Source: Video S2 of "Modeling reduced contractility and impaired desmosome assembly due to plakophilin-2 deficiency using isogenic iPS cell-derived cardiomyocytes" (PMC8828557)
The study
The authors took iPS cells from a patient with arrhythmogenic cardiomyopathy carrying a heterozygous frameshift in PKP2, which encodes the desmosome protein plakophilin-2. By CRISPR/Cas9 they made matched lines with a heterozygous, corrected or homozygous frameshift PKP2 genotype, differentiated them into beating cardiomyocyte monolayers, and compared them.

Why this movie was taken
It follows the homozygous frameshift line (NHEJ-iPSC-CMs, 31-bp deletion in both alleles) at the same plate position on days 14 and 19 after the start of differentiation. No dye is used. Grey is the bright-field image; the overlaid colour map is computed by motion vector analysis and is used to read out excitation propagation. In the matching figure, blue to red means motion velocity from 0 to 30 µm/s. Playback is 1/4 speed. The two days are probably shown one after the other, but the supplied frames carry no day label, clock or scale bar, so the switch point is unsure.

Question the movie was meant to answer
How does contractile motion spread through this field over time, and does the pattern differ between the two days?

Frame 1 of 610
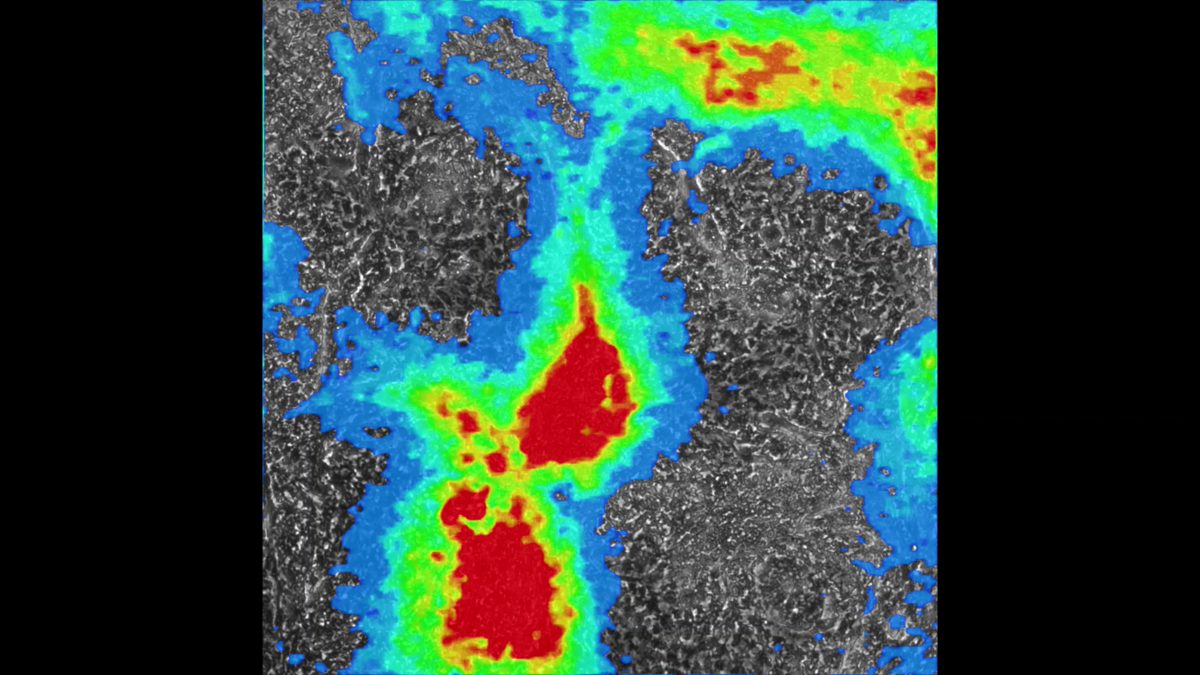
This is a sheet of cardiomyocytes derived from human iPS cells, in which each beat begins as an action potential, passes from cell to cell mainly through gap junctions, and triggers calcium release that makes the sarcomeres shorten. Desmosomes hold the cells together under that pull: cadherins bind across the gap, and plakophilin-2 helps plakoglobin and desmoplakin couple them to the desmin filaments inside. Here both PKP2 alleles carry the frameshift, so the movie probes whether neighbouring cells stay mechanically joined, and excitation keeps spreading, as the culture ages from day 14 to day 19. In other work, loss of plakophilin-2 also disturbs connexin-43 and sodium channels, so adhesion and conduction could fail together.

The sheet is already mid-beat, and its motion is uneven. Two neighbouring patches move at the top of the scale, near 30 µm/s, joined by a slower bridge, while a separate band along one edge moves at intermediate to high speed. Motion fades gradually around them, probably in part because contracting cells drag their neighbours passively. Large cell-covered areas between them register no motion; they may be non-myocytes, uncoupled myocytes, or myocytes at another phase. Speed alone cannot separate contraction from relaxation, and one frame gives no direction of spread.

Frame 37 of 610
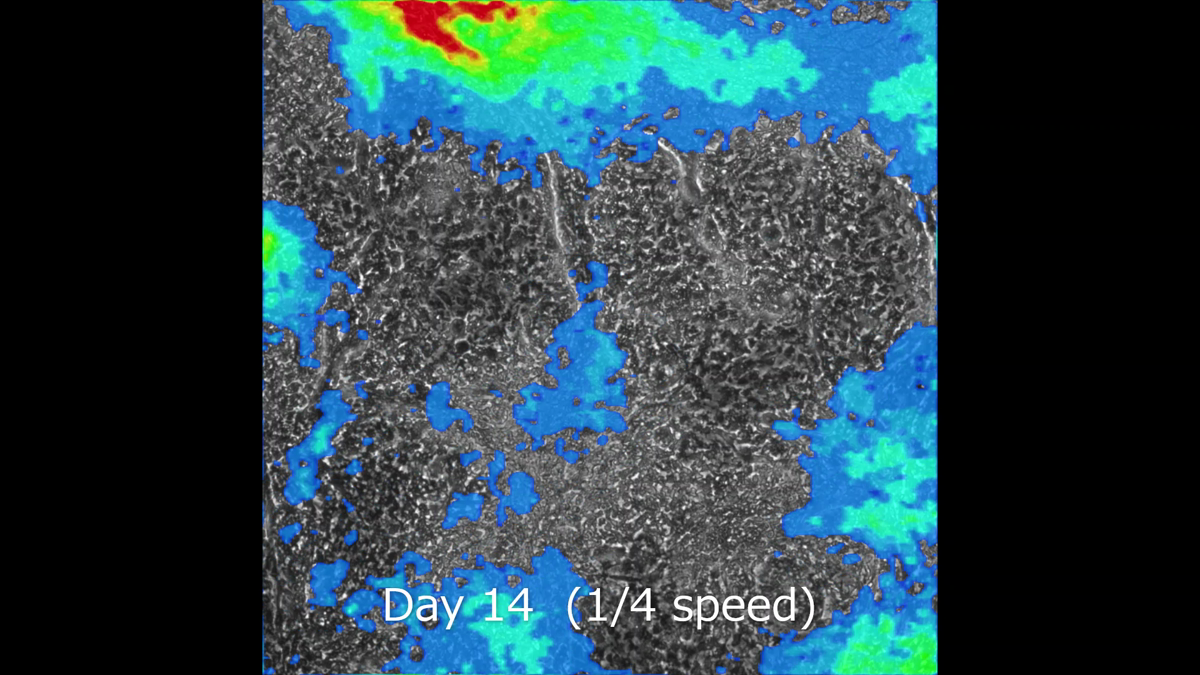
On day 14, now confirmed by the caption, this plakophilin-2 mutant sheet does not move in unison: neighbouring regions reach their fastest motion at different times. The two central patches move near the top of the scale, nearly fall quiet, move again and quiet down once more. In this second phase the upper patch reaches only about half its first speed, while the lower one briefly returns to near top speed. A fast phase followed by a weaker one fits one twitch: sarcomeres shorten as calcium is released, then lengthen as SERCA pumps it back. Two unequal beats remain possible, especially below.

The lateral margin speeds up as the centre slows, while in the band along the adjoining edge the fastest zone shifts from one end toward the other. That suggests excitation reaches these regions in turn, though tugging by neighbours could shift the peaks too. The large areas between them stay still in nearly every phase, making myocytes merely beating at another phase less likely; non-myocytes or quiescent myocytes fit better. Delayed motion alone does not show that desmosomes or gap junctions have failed.

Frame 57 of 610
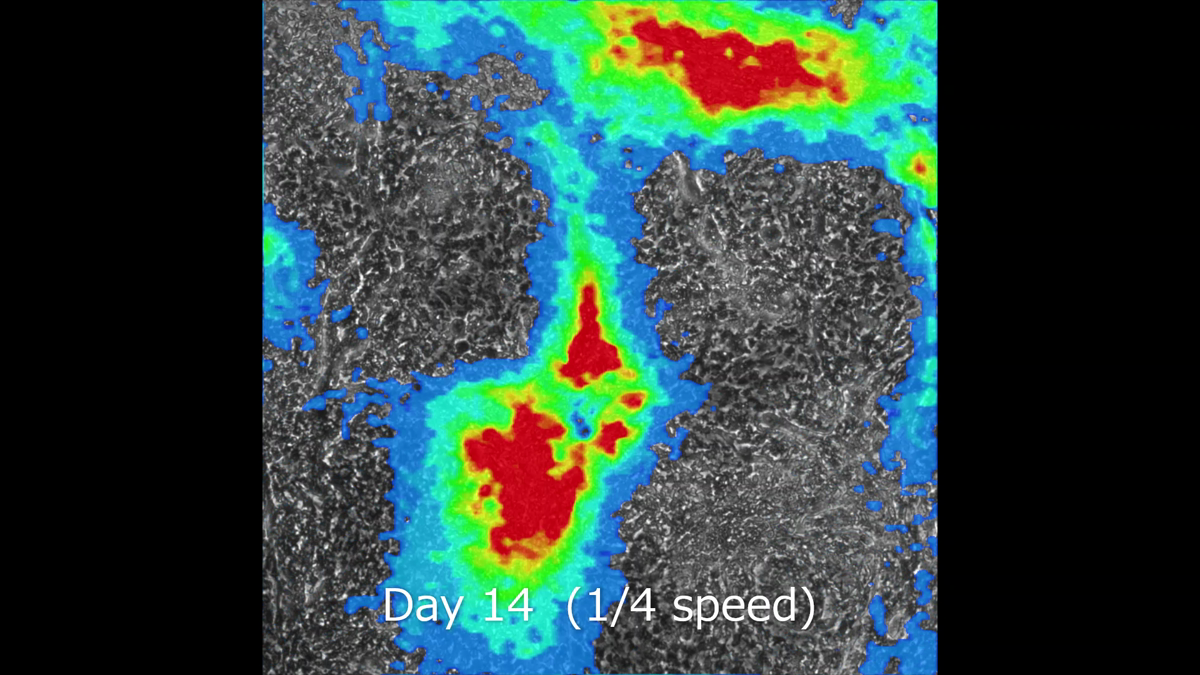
Excitation most likely now runs through a connected network of myocytes. Fast motion sweeps along the band at the sheet's edge, while a branch enters a narrow strand, advances along it and reaches the broad central patch, which then moves at the top of the scale. Passive tugging alone should reach the patch almost at once and weaken with distance; instead motion arrives late and strengthens, so the patch probably fires and contracts itself. This strengthens the earlier idea of activation in turn.

Behind the first front, the band slows, then a second fast zone follows in the same direction. The band tissue is first drawn back toward the cells that fired before it, then reverses as the front moves on. The second zone is therefore probably tissue released upstream and tugged by newly contracting neighbours downstream, perhaps with early relaxation.

The nearly still spot between strand and patch may be where opposing pulls cancel. The cells flanking the strand stay still, so it may be the patch's main route. Conduction therefore persists along this path despite the PKP2 frameshifts, but without a corrected control, we cannot call it slowed.

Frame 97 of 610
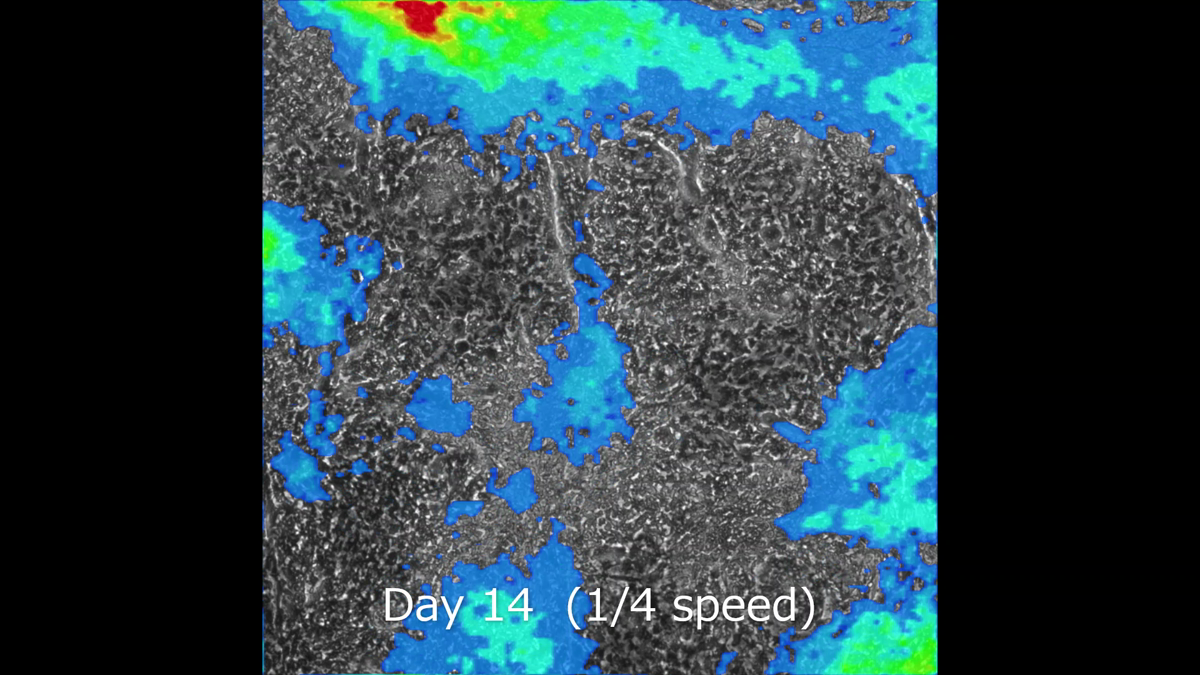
The myocyte network appears to carry one beat through to its far side, then relax. After the central patch, the patch below it reaches top speed, and the lateral margin follows as the centre fades. Each region peaks at high speed after the last has begun, which supports relayed excitation more than passive pull.

A near-lull follows, then the centre moves again, mostly more slowly, with the lower patch and margin now moving at nearly the same time. This fits sarcomeres lengthening as SERCA clears calcium while stretched neighbours recoil, although the lower patch again reaches top speed, so a second activation there remains possible.

Beside the centre, slow motion spreads briefly into quiet cells, probably as drag. A thin cord farther out moves faster than the tissue between, so it may hold late-firing myocytes or be recoiling.

As the centre settles, the upstream end of the edge band reaches top speed, probably starting another beat.

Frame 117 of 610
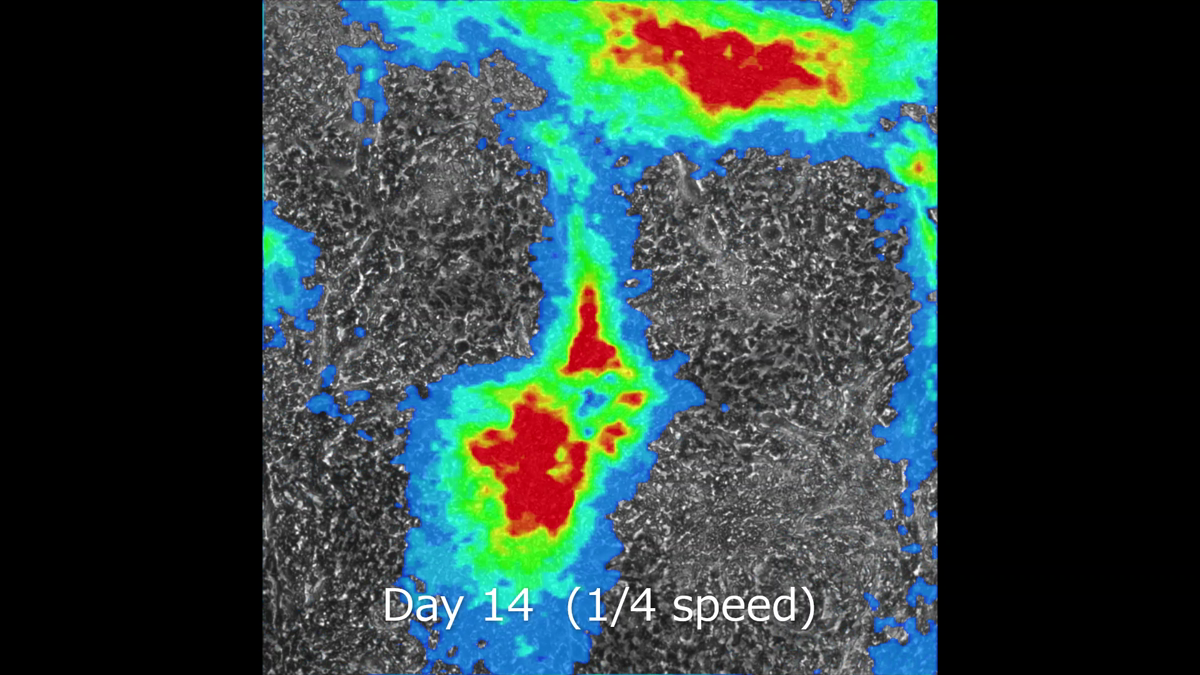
The myocyte network fires its next beat along the same route, so the path is a stable feature of this sheet rather than a chance of one beat. Fast motion again starts at the upstream end of the edge band and sweeps along it, branching into the strand. The front reaches mid-strand, then its far end, then spreads into the central patch, which peaks about 60 frames after its last peak. One pass of the front per patch peak favours a single twitch with relaxation over two unequal beats.

Slow motion runs ahead of the strand's front, probably as myocytes pull on cells not yet active. As the patch contracts, the strand just above moves fast again, perhaps lengthening, with the same nearly still spot between them.

The band's front also turns into the lateral margin, a second possible route. A short spur into the quiet tissue slows and recedes, fitting drag or a dead end. The mutant cells still relay this beat, while the quiet flanks stay unrecruited.

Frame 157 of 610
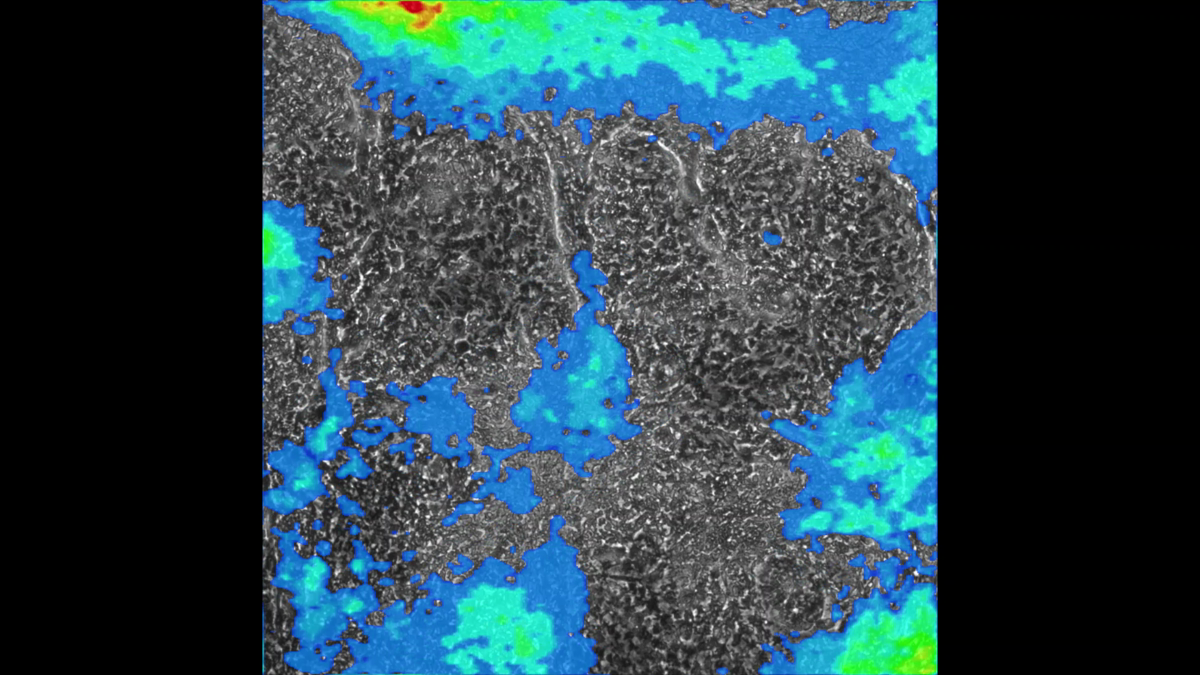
The myocyte network completes this beat in much the same order as the last, relaxes and starts another, so excitation keeps a stable route and rhythm. As the central patch peaks, the patch below joins it at top speed; the lateral margin follows as both fade. The band's far end and the upper margin move just before the lower margin peaks, with still tissue between margin and patches, so a second wave arm probably rounds the corner. A link outside the field remains possible.

The still spot between strand and patch now moves at top speed, so those cells are not fixed; balanced pulls fit better.

After a lull, the lower strand and both patches move again almost together, without a new front descending the strand. The tissue slides back toward its resting position, so even the lower patch's repeat of top speed is relaxation and recoil, not a second activation.

The thin outer-flank cord stays still this time, although the patch beside it contracts and relaxes just as it did one beat earlier, when the cord moved. Drag or recoil from the patch should have moved it again, so the cord probably holds myocytes that skipped this beat.

The band's upstream end then reaches top speed again, about 60 frames after its last start.

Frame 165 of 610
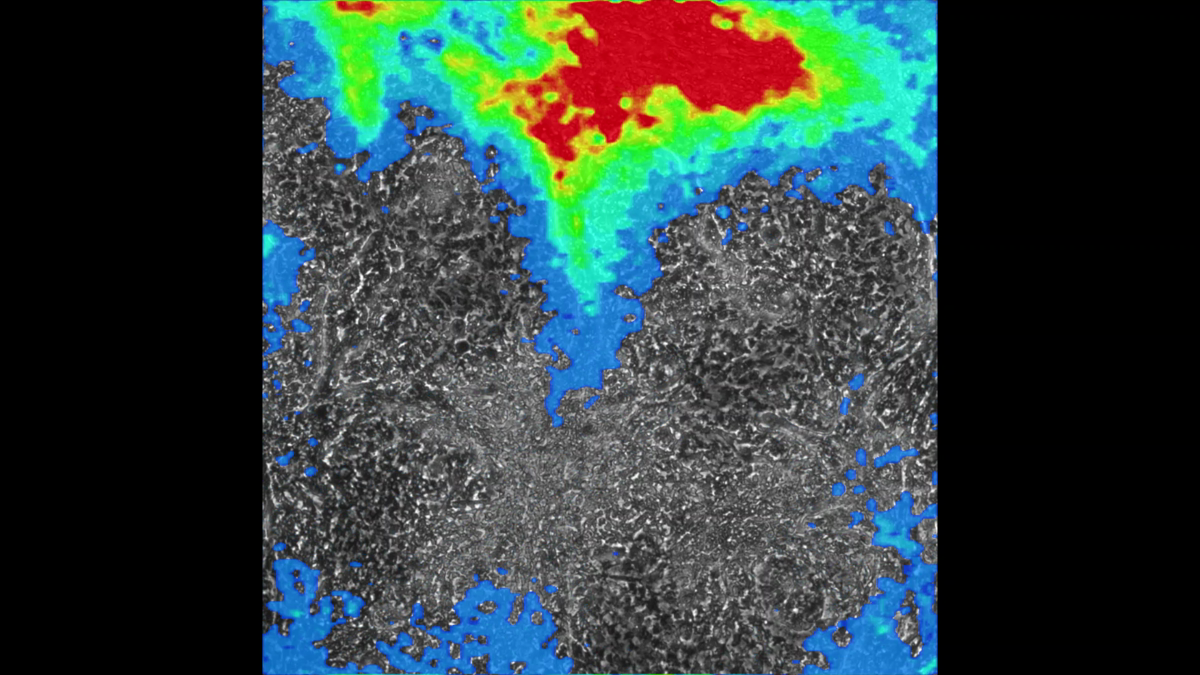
The third beat we have followed is entering the network while the far side is still finishing the previous one. Motion in the central patch dies away, and the lower patch and margins slow, as expected if their myocytes have nearly finished lengthening. The central patch is thus almost still before the new front reaches it, so it probably has time to recover between beats.

Upstream, top-speed motion crosses more than half the edge band and funnels into the mouth of the strand. Behind it, tissue slows and a small fast zone reappears at the upstream end, perhaps as those cells are tugged by neighbours contracting downstream or begin to relax.

Slow motion reaches the strand's lower part almost as soon as the band contracts, and speed falls steadily from the mouth downward. That gradient fits pull ahead of the active front, and the strand tissue does shift toward the band. Force therefore still passes between cells despite the PKP2 frameshifts, through remaining junctions or shared matrix. The short spur moves again but leaves the quiet tissue beyond unrecruited.

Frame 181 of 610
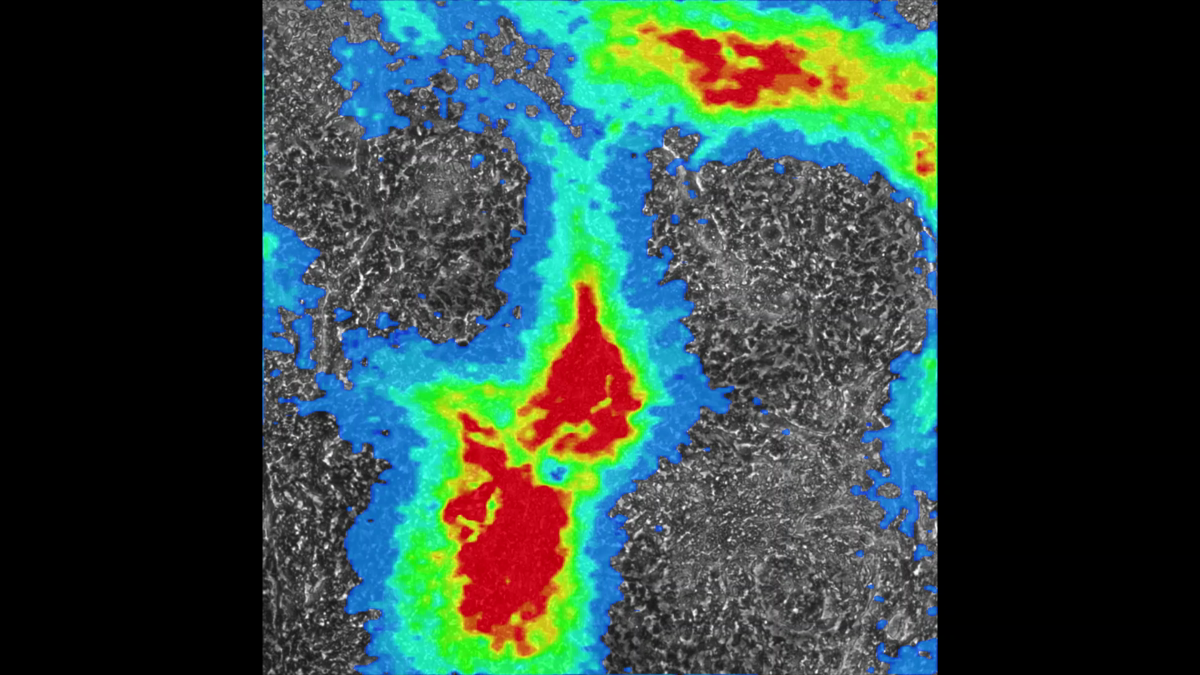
The myocyte network relays its third beat from the strand into the central patch, again about 60 frames after the last peak. The front does not advance evenly. It runs down the strand as a narrow fast core, lingers as a small spot where the strand opens out, covering about half the ground per step that it then covers in the patch, and recruits the wide patch before continuing toward the lower one. A delay there would fit a source-sink mismatch, with few strand cells supplying current to charge many patch cells. Pull ahead of the front blurs its true speed, and any geometry like this could cause it without mutant plakophilin-2.

As the patch contracts, the strand's lower end speeds up again and reverses, from being drawn toward the band to being drawn past its resting place toward the patch. It is probably stretched by the patch. The nearly still spot between them shifts downstream into the patch, supporting a moving balance of opposing pulls.

Meanwhile the band's front reaches the corner, and a slower fast zone follows it as band tissue is released and tugged downstream. The flanks show only graded, slow motion.

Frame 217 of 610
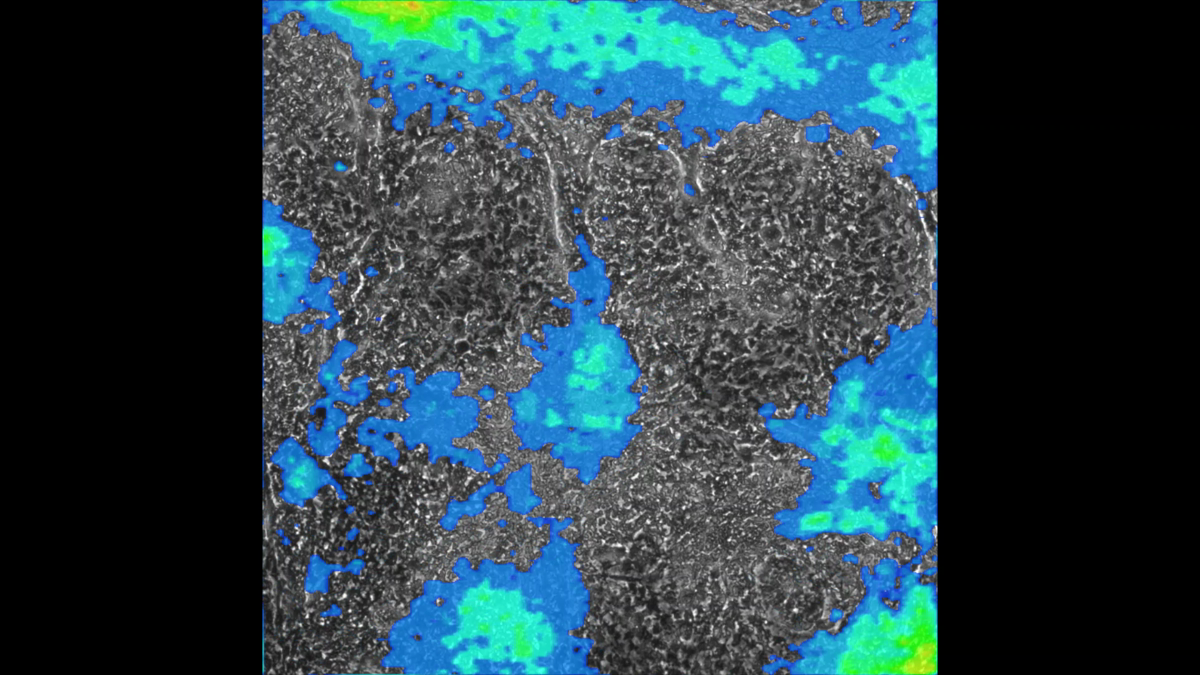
The myocyte network finishes its third beat, relaxes and begins a fourth. As the central and lower patches fade from top speed, the lateral margin peaks, fastest at its lower corner, so this far side again comes late. The tissue between the two patches then keeps moving while they slow. It was nearly still moments earlier, which again fits a shifting balance of opposing pulls.

After this lull, both patches move again almost together while the upper strand stays slow or still. With no new front arriving, this is most likely relaxation, mostly slower than contraction, although the lower patch briefly reaches top speed.

The thin cord in the outer flank moves again, 120 frames after it last did, having skipped the beat between. The neighbouring patch relaxed alike on both beats, so recoil cannot easily explain the alternation. The cord more likely holds weakly coupled myocytes that follow every second beat. Its motion starts about 20 frames after the patch's peak, which fits slow, late entry of excitation.

The upstream end then speeds up again, about 60 frames after its last start. The PKP2 mutant cells thus keep rhythm and route over these beats in the main network, while most of the flanks remain unrecruited.

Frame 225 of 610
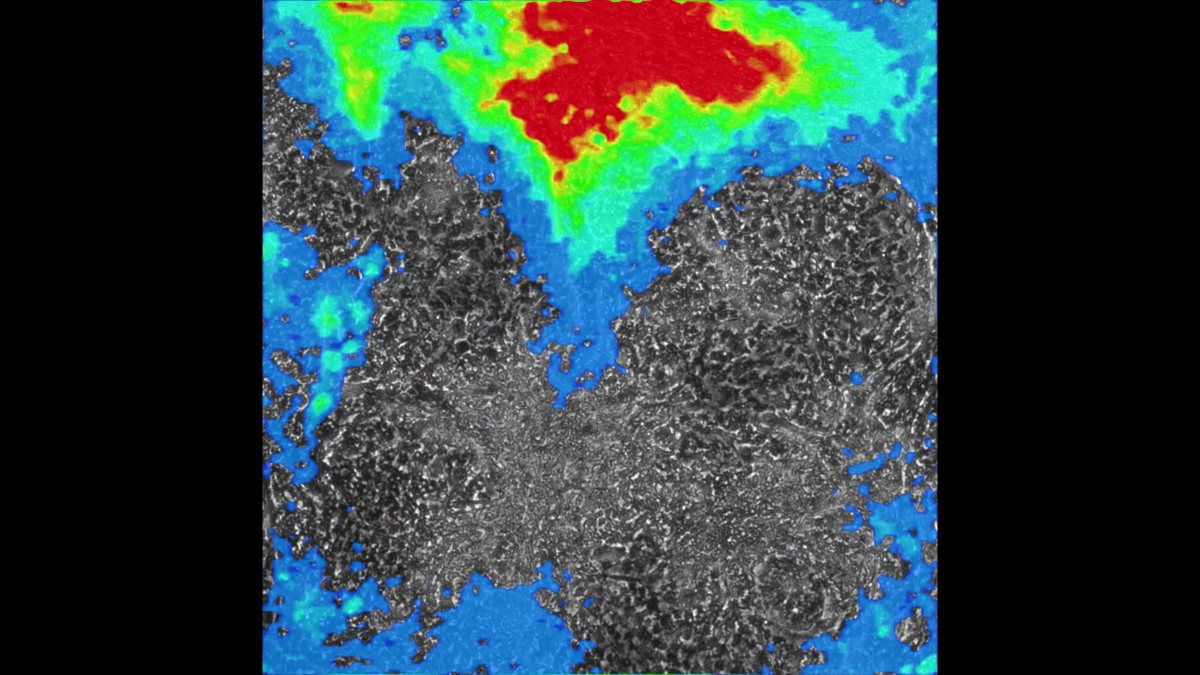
The fourth beat we have followed enters the network on schedule. The edge band's myocytes reach top speed in sequence from the upstream end until the front has crossed more than half the band and entered the strand's mouth, as it had about 60 frames ago. The repeat at this same phase fits one upstream pacing source driving a fixed route.

Behind the front, the tissue slows and the upstream end then speeds up again, perhaps as neighbours contracting downstream begin to tug on it.

The central patch finishes relaxing and falls almost still before its next activation, while the lower patch and margins slow. Speed again falls steadily from the mouth down the strand and fades at the patch's upper edge, fitting pull ahead of the front.

The outer-flank cord moves a second time, more slowly, about 20 frames after its first motion, and slides back toward its resting place. In between it had stayed displaced, so it probably shortened, held and is now relaxing: a small twitch of its own. Still tissue separates it from the spur, so excitation probably did not come that way.

